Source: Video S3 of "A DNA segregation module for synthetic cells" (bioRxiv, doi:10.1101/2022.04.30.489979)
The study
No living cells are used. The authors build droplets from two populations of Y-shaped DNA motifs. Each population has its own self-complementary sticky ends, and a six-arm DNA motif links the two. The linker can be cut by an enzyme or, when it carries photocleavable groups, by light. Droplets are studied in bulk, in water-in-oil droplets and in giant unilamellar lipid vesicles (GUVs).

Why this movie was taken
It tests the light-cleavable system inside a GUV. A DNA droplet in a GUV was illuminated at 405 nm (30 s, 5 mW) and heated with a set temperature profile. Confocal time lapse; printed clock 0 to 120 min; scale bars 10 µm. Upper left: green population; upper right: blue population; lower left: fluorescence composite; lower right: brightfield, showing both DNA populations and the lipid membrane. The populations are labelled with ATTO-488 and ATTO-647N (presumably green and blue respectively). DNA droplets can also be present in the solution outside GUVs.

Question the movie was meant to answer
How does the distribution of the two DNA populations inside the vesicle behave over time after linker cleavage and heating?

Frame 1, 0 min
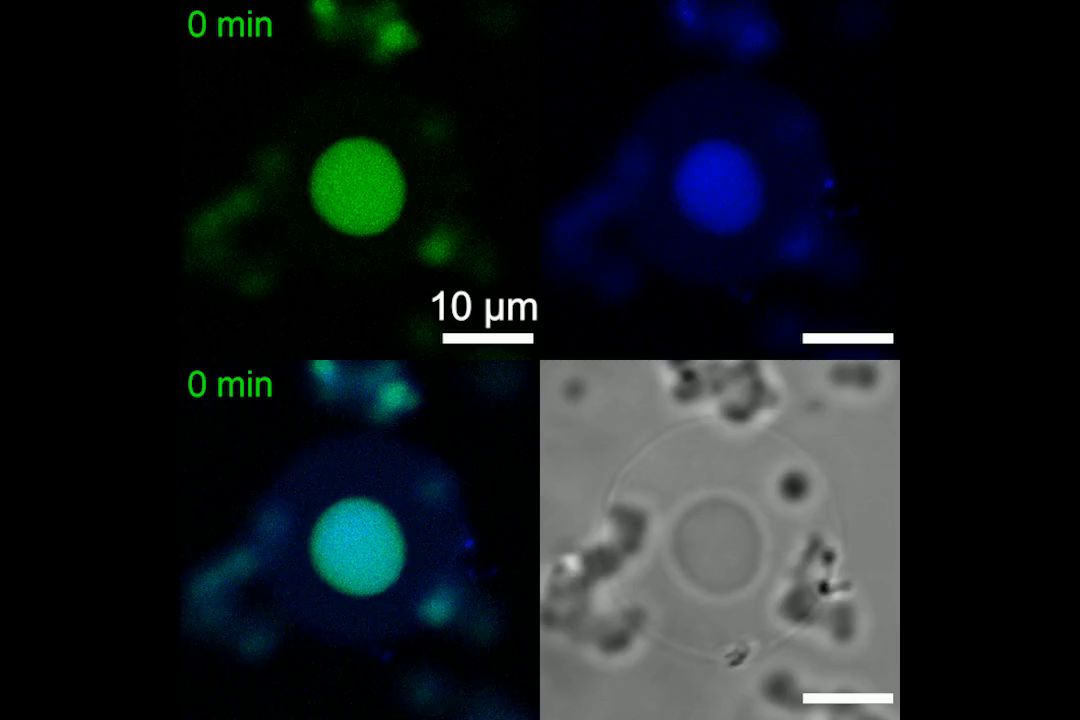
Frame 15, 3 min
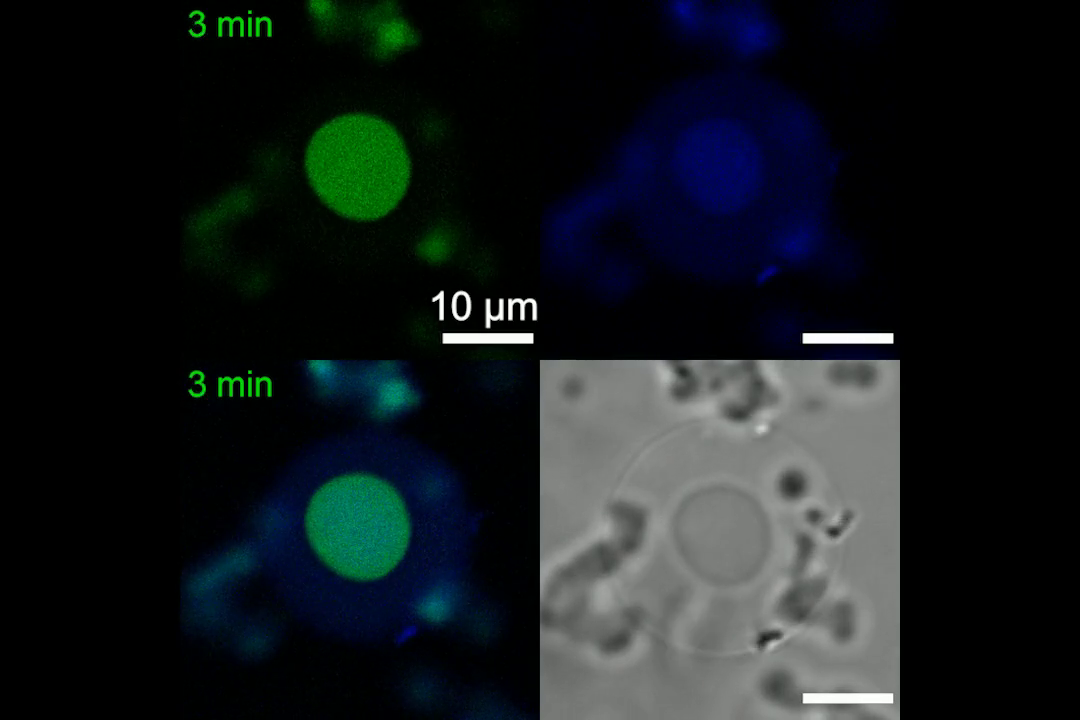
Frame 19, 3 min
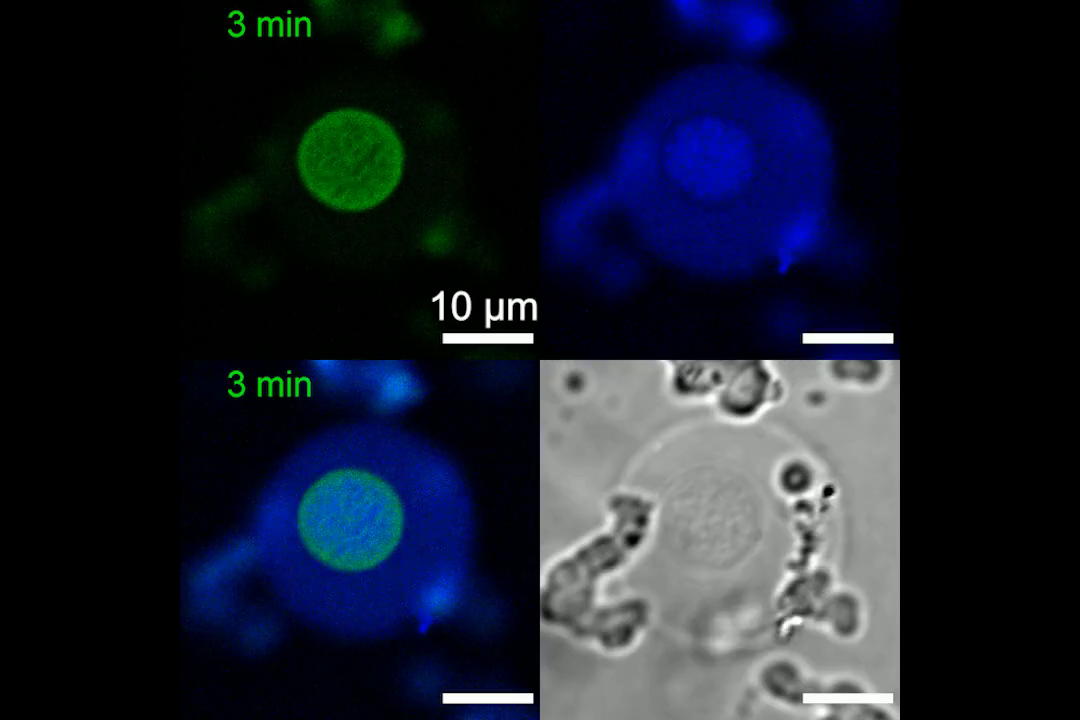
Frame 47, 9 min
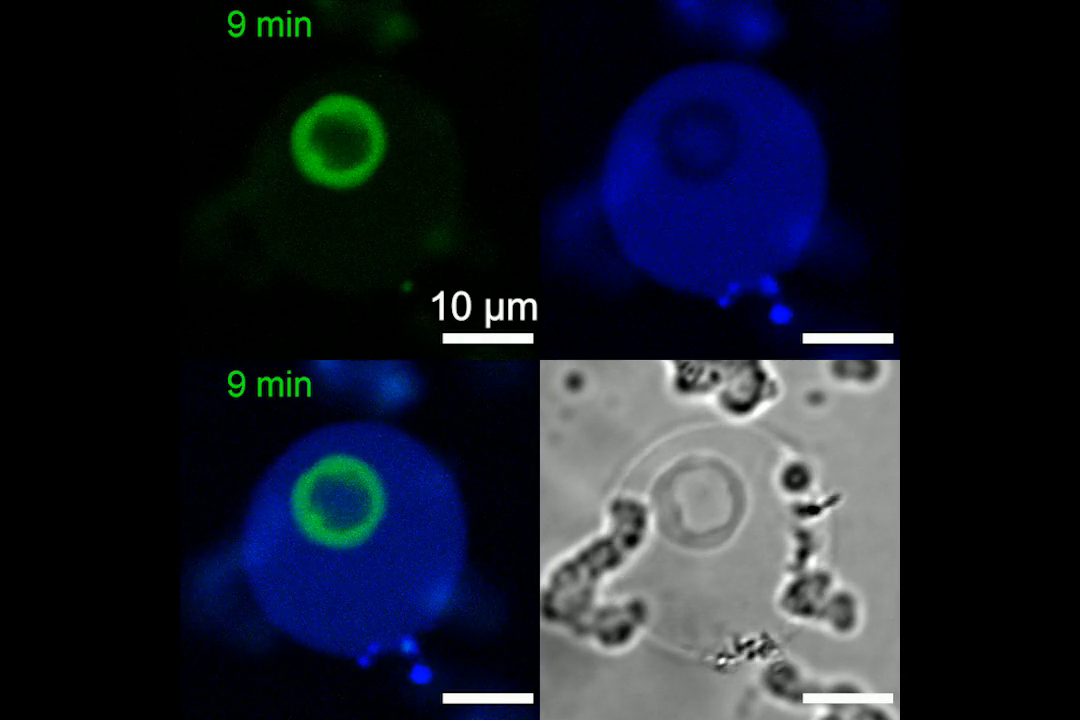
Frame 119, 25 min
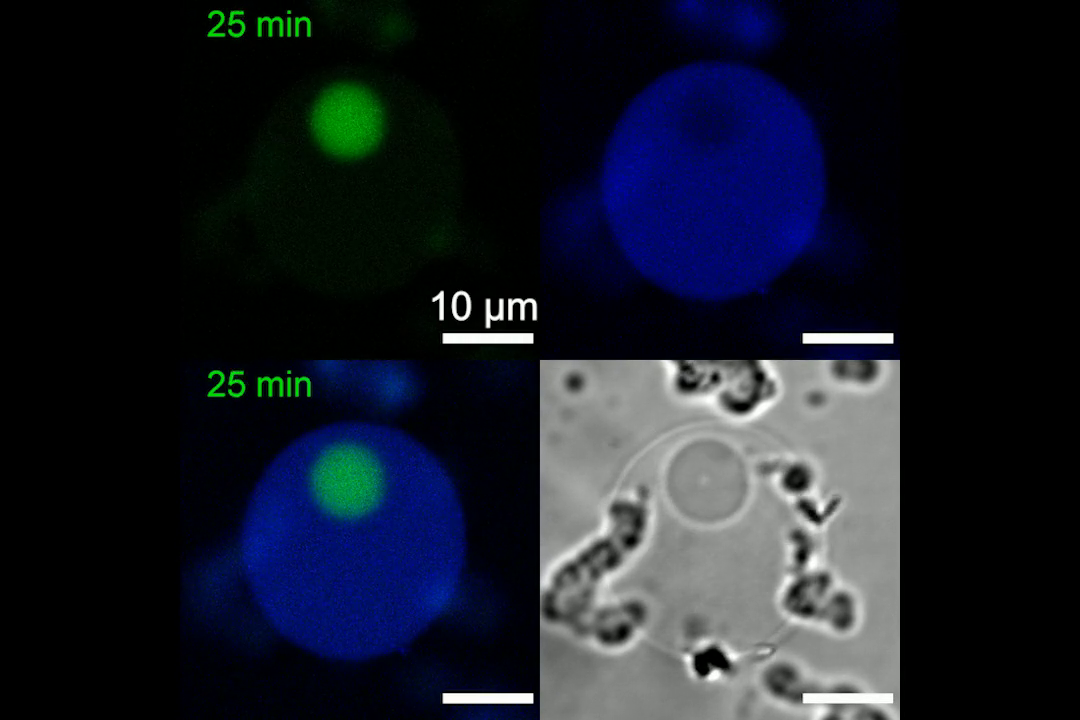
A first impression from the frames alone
Demixing passes through a hollow ATTO-488 capsule instead of two liquid lobes. Frames: a fine two-phase texture fills the droplet at 3 min. By 6 min ATTO-488 forms a thin continuous rim with a few strands on one side, and brightfield shows several small compartments inside. By 9 min one cavity remains, at lumen level in ATTO-647N. Knowledge: two immiscible liquids of similar stability would usually coarsen to side-by-side or core-shell drops. Inference: simultaneous linker loss and melting of one component leaves the more stable network as a contracting skin, like selective leaching of a mixed network. The background does not mention a DNA capsule made this way without a template, and it could be a route to a permeable compartment within a compartment.

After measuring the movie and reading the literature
Cut DNA droplet briefly becomes a hollow shell
In the one vesicle filmed, after its linkers were cut by light and it was warmed, a mixed DNA droplet lost one DNA type to the surroundings while the other type briefly formed a hollow ball, which filled in to a solid drop by about 25 minutes.

What is missing comes first. This is one vesicle; three other movies, under other conditions, show no capsule in the frames sampled. There is no uncut droplet under this heating, no z-stack and no tracer test, so cause, liquidity and full closure are untested.

What is seen. A droplet of two linked DNA species sits in a lipid vesicle; light cuts the linker and the sample is warmed to about 45 °C. Green fills the droplet at frame 15 and is textured at frame 19. By frame 36 the centre has 14% of rim intensity. A green wall bounds the hole in 36 of 36 sectors from frame 22 to 53, and in none at frame 15. Several compartments become one cavity by 8-9 min. In the cut vesicle of Video S4 the same centre-to-edge measure never falls below 0.79 in 37 frames.

Blue leaves too. Its droplet-to-outside ratio falls from 5.9 to 2.4 during heating, before any texture, and reaches about 1 when one cavity remains.

Two points change the first reader's account. The capsule outlives 9 min: brightfield shows a shrinking cavity until about 25 min, while the confocal section, which had slid off the equator, looks solid from about 16 min. That slide shows the shell covered on one side. And the wall has two stages. Up to frame 43 its volume falls about 28% with little loss of green signal, which favours the reader's contraction. After that it is roughly constant in both green and brightfield while the cavity drains, which is filling in.

My explanation is transient vacuolisation: the less stable blue species dissolves, pockets fuse inside green, and surface tension closes the hole. Fig. S9 supports selective loss of blue, with dyes swapped as control, though at 55 °C in water-in-oil droplets. Fig. S7 agrees weakly. Against it, Fig. 3a shows no segregation at 45 °C in water-in-oil droplets, so something else about the vesicle preparation must matter.

The paper prints the ring at 6 and 11 min in Fig. 4b, without discussing it in the passages read. The nearest paper opened, on RNA droplets with cut linkers, reports collapse with a central vacuole. Vacuoles that fuse to a shell and collapse are known in peptide droplets, and vacuoles in cut DNA droplets. What remains new is one case with two DNA species, one forming the shell while the other leaves. Two-colour z-stacks with an uncut control would test it.

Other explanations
(a) Leached network contracting as a skin (first reader), about 20% as the whole account: strands, irregular cavity and the 28% wall loss to frame 43 are for it; later rounding and constant wall volume are against it. A mixed course, contracting first and filling later, is what the numbers favour.
(b) Core-shell demixing with a blue liquid core, about 10%: blue exceeded outside at frames 22-29 (1.3-1.5), so it may fit the first 2-3 min; later lumen equals outside.
(c) Open cup or ring, about 5% for a gross opening: 36 of 36 sectors walled in plane, concentric brightfield cavity, solid off-equator section. A pore, or an opening on the unscanned side, is not excluded.
(d) Optical artefact, under 2% for the hollow itself: three channels agree. It does explain the blue jump at frame 19 and the too-early confocal closure.
(e) Heating alone: untested here. The unilluminated GUV in S4 stays mixed at 55 °C (1 vesicle, Fig. S13), another preparation.

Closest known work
Nearest: PMC12887606 (passages opened; later, same group leader). Ribozyme cuts the linker in two-species RNA droplets, which 'first collapsed, accompanied by vacuole formation in the center'. Same: linker cleavage, shrinkage, central vacuole during segregation. Differs: RNA, no heating, vacuole not described as a shell of one species.
PMC10582082 (passages opened): multiple vacuoles fuse into one and the shell collapses to a drop in peptide coacervates; cites transient shells after deep temperature quenches and building-block degradation. Same sequence, different chemistry and only one droplet species.
PMC10275875 (passages opened): vacuoles grow and burst in enzyme-cut DNA nanostar droplets; one species, vacuoles pop rather than shrink.
PMC11350047 (passages opened): timed division of DNA droplets; capsule terms appear only in its references.
PMC8790810 (could not be opened): capsule-like DNA hydrogels, known by title only.
PMC8894376 (abstract only): hollow prion/synuclein/RNA condensates.
Left as new: a two-species DNA droplet in which one species makes the shell while the other dissolves, with a two-stage closing; one vesicle.

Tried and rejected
Constant wall volume over the whole event: rejected after a check, where the wall loses about 28% between frames 29 and 43; kept only from frame 43. Absolute blue intensity: rejected, gain or focus changed at frame 19. Confocal hole size after frame 53: rejected, section off the equator. First radius table: wrong scale bar. Closure law: linear (R2 0.974) and exponential (0.976) fits cannot be told apart. Automated brightfield cavity edges before frame 36 and after 121: not usable. Integrated green falls about 15% after frame 36; bleaching, off-equator section and true loss were not separated. Searches for a hollow DNA shell left by selective dissolution found nothing closer.

